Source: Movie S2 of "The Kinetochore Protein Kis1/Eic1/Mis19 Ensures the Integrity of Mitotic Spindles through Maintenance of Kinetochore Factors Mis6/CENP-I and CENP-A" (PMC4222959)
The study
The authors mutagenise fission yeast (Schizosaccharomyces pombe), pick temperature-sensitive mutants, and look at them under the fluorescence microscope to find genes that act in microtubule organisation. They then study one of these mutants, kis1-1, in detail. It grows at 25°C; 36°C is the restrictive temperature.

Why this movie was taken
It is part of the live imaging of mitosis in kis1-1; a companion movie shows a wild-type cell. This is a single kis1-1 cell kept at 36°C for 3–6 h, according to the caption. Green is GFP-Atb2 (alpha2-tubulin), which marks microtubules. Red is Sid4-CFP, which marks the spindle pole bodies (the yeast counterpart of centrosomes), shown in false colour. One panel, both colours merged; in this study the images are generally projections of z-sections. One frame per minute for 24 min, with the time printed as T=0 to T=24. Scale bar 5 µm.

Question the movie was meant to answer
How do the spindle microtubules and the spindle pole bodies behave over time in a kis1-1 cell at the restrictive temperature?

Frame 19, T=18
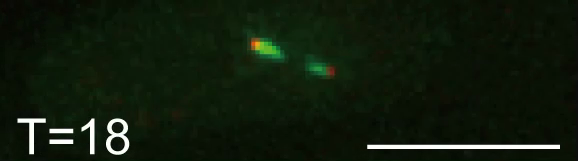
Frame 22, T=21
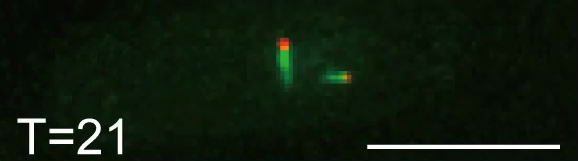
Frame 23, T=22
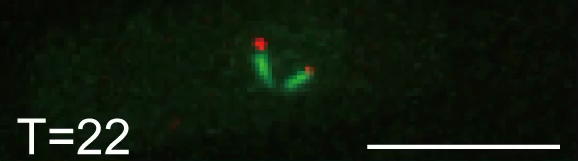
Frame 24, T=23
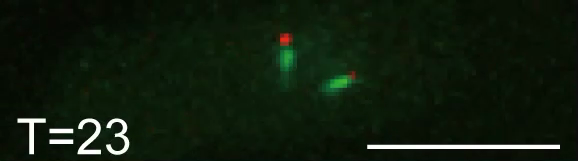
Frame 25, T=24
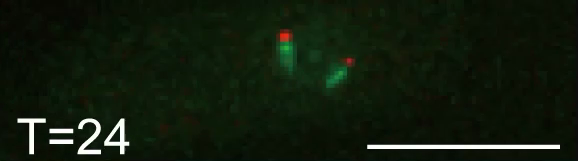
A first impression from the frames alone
The broken halves fold steadily toward the same side of the cell, while the line joining the SPBs hardly turns. Frames: the angle between the arms falls in every measured step, from nearly collinear at T=18 to about 120° (T=19-20), 90° (T=21), 75° (T=22), 60° (T=23) and 55° (T=24). Over the same time the SPB distance goes up and down between 1.4 and 2.4 µm. The SPB-to-SPB axis stays within about 10-12° (roughly 20-30° to the cell's long axis), so the bundles turn about their poles and are not simply carried by a rotating nucleus. My notes called this free or independent pivoting, but a one-way, two-sided closing is not what two free hinges would be expected to do. Inference: both arms may still be tied at their outer ends to one object, such as a displaced chromosome mass, or be steered by a changing nuclear-envelope shape. Minus-end-directed motors zippering faint microtubules could also fold them. Six one-minute steps in one cell could still be chance, and the angles are projected.

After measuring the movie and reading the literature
Broken yeast spindle halves swing into a V
In the one mutant yeast cell filmed, the two stubs of a snapped spindle swing about their poles from a straight line into a V of roughly 45 to 70 degrees within six minutes; what moves them was not tested, and ordinary random swinging gives a V this narrow in about 2 to 20 of 100 simulated cells, or about 1 to 4 if it must also close this smoothly.

What decides the cause could not be tested: there is one broken spindle in one cell, in projection, once a minute, with no chromatin or envelope channel. The strain carries a kinetochore marker, but the movie does not show it.

What is seen, in 1 of 1 broken spindle: the spindle thins and parts at T=18, leaving a short microtubule bundle on each spindle pole body. Over six minutes the stubs go from a straight line to a V. The angle between their principal axes is 177, 120, 125, 97, 78, 63 and 57 degrees; the line from pole to bundle centroid ends at 44. The line joining the poles stays within 12 degrees. Intact halves measured in full give 172-179 degrees. A harsher control, using only stub-sized pieces, spreads to 164-180 in this cell and 144-178 in wild type. Post-break angles lie below all of these, so the folding is real.

'Falling in every step' is not established. Each estimator has one rise, at different frames. My first version said the stubs waver; a bootstrap gives errors of 4-11 degrees per arm, and only one back-swing above 10 degrees, the right arm at T=23, appears in both estimators. Single steps cannot be read either way.

The best explanation, at about 55%, is random pivoting. Published fission yeast bundles swing randomly about the pole at about 3-5 degrees squared per second, or 20-23 degrees per minute; here the step RMS is about 21, part of it error. From straight, pivoting can only lower the angle. In simulation a same-side V this narrow arises in 3-12% of runs at 4.5 degrees squared per second. Against this, a near-monotonic course as well is 1-4%, the first-minute drop is 1-16% (3-7% at published rates), and the drift has t of about -2.3 over six steps. Those criteria were picked after seeing the data. Steering is therefore open. A tight tether is disfavoured, because the tip gap jumps between 0.27 and 1.14 µm and is about 1 µm at the narrowest V. Pole distance falls over T=19-22, as motors pulling would give, but recovers. Tilt could exaggerate the later narrowing.

The paper names this spindle collapse and plots only pole distance; I found no description of folding. Figure 3E seems to be another cell, with nearly straight stubs at 30 minutes. The nearest paper I opened shows bundles pivoting and then opening to 180 degrees. What remains new is one example of closing after breakage. Three-dimensional imaging of many broken cells with chromatin marked would decide.

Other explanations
(a) Stubs steered or held by a displaced chromosome mass (about 18%). For: low chance odds above; kis1-1 keeps several outer-kinetochore proteins; bisector stays 109-132 deg. Against: tip gap jumps 0.27-1.14 um and is about 1 um at the narrowest V, which disfavours a tight, not a loose, tether; in Fig 3E kinetochores lie along a dim, straight spindle at 30 min. Untested: strain HH20 carries Cnp3-tdTomato but the movie does not show it.
(b) Active steering by envelope shape (about 10%). No marker; GFP haze roughly centred on the SPB midpoint but contaminated by arm glow: undecided.
(c) Minus-end-motor zippering (about 5%). Tip gap does not close. SPB distance does fall from 2.42 to 1.39 um over T=19-22, which speaks for it, but it recovers to 2.00 and 1.79. Published Cut7 sliding opens the angle to 180; other motors untested.
(d) Change of view (about 12% as main cause of the later narrowing). Rotation cannot bend a straight object, but once bent, tilt can exaggerate the projected angle; at T=22 SPB distance dips to 1.39 um with the axis unchanged. Projected data cannot exclude it.
(e) Threshold or colour-offset artefact of the whole effect: excluded by two estimators and the controls; it does limit single steps.

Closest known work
Nearest: PMC6533735 (opened in passages): S. pombe bundles pivot randomly about both SPBs (4.5 deg2/s), then open to 180 deg via Cut7 during spindle reassembly. Same: hinged bundles on two SPBs. Left as new here: one example of the reverse, closing to a V after a kinetochore-mutant spindle breaks. 
PMC4127178 and PMC4863148 (opened): random pivoting at SPBs, no broken spindle. 
PMC6826280 (opened), PMC9018073 (opened), PMC6834199 (opened): spindle collapse in peg1, ase1 and alp14 dis1 mutants; no hinge angle in the passages read (their figures were not viewed). 
PMC3983083 (abstract only): astral pivoting in budding yeast. 
Laser-severed S. pombe spindles: not found in two searches, unchecked.

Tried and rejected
Withdrawn: 'each stub wavers back and forth'. Most back-swings are within bootstrap error (4-11 deg) or absent in the second estimator. Withdrawn: 'each reverses at least twice, and the V rocks as a whole'. Arm-vs-axis column in a check was wrong (unnormalised vector), replaced by a check. Planar random-walk null: final <=60 in 8-16% at 20-25 deg per step, 2% at 15; with near-monotonic course 1-5%. In a check the 'start180' rows' same-side column is for one minute only and is not used. Nuclear haze as envelope proxy: undecided. Whole-effect artefact: rejected.

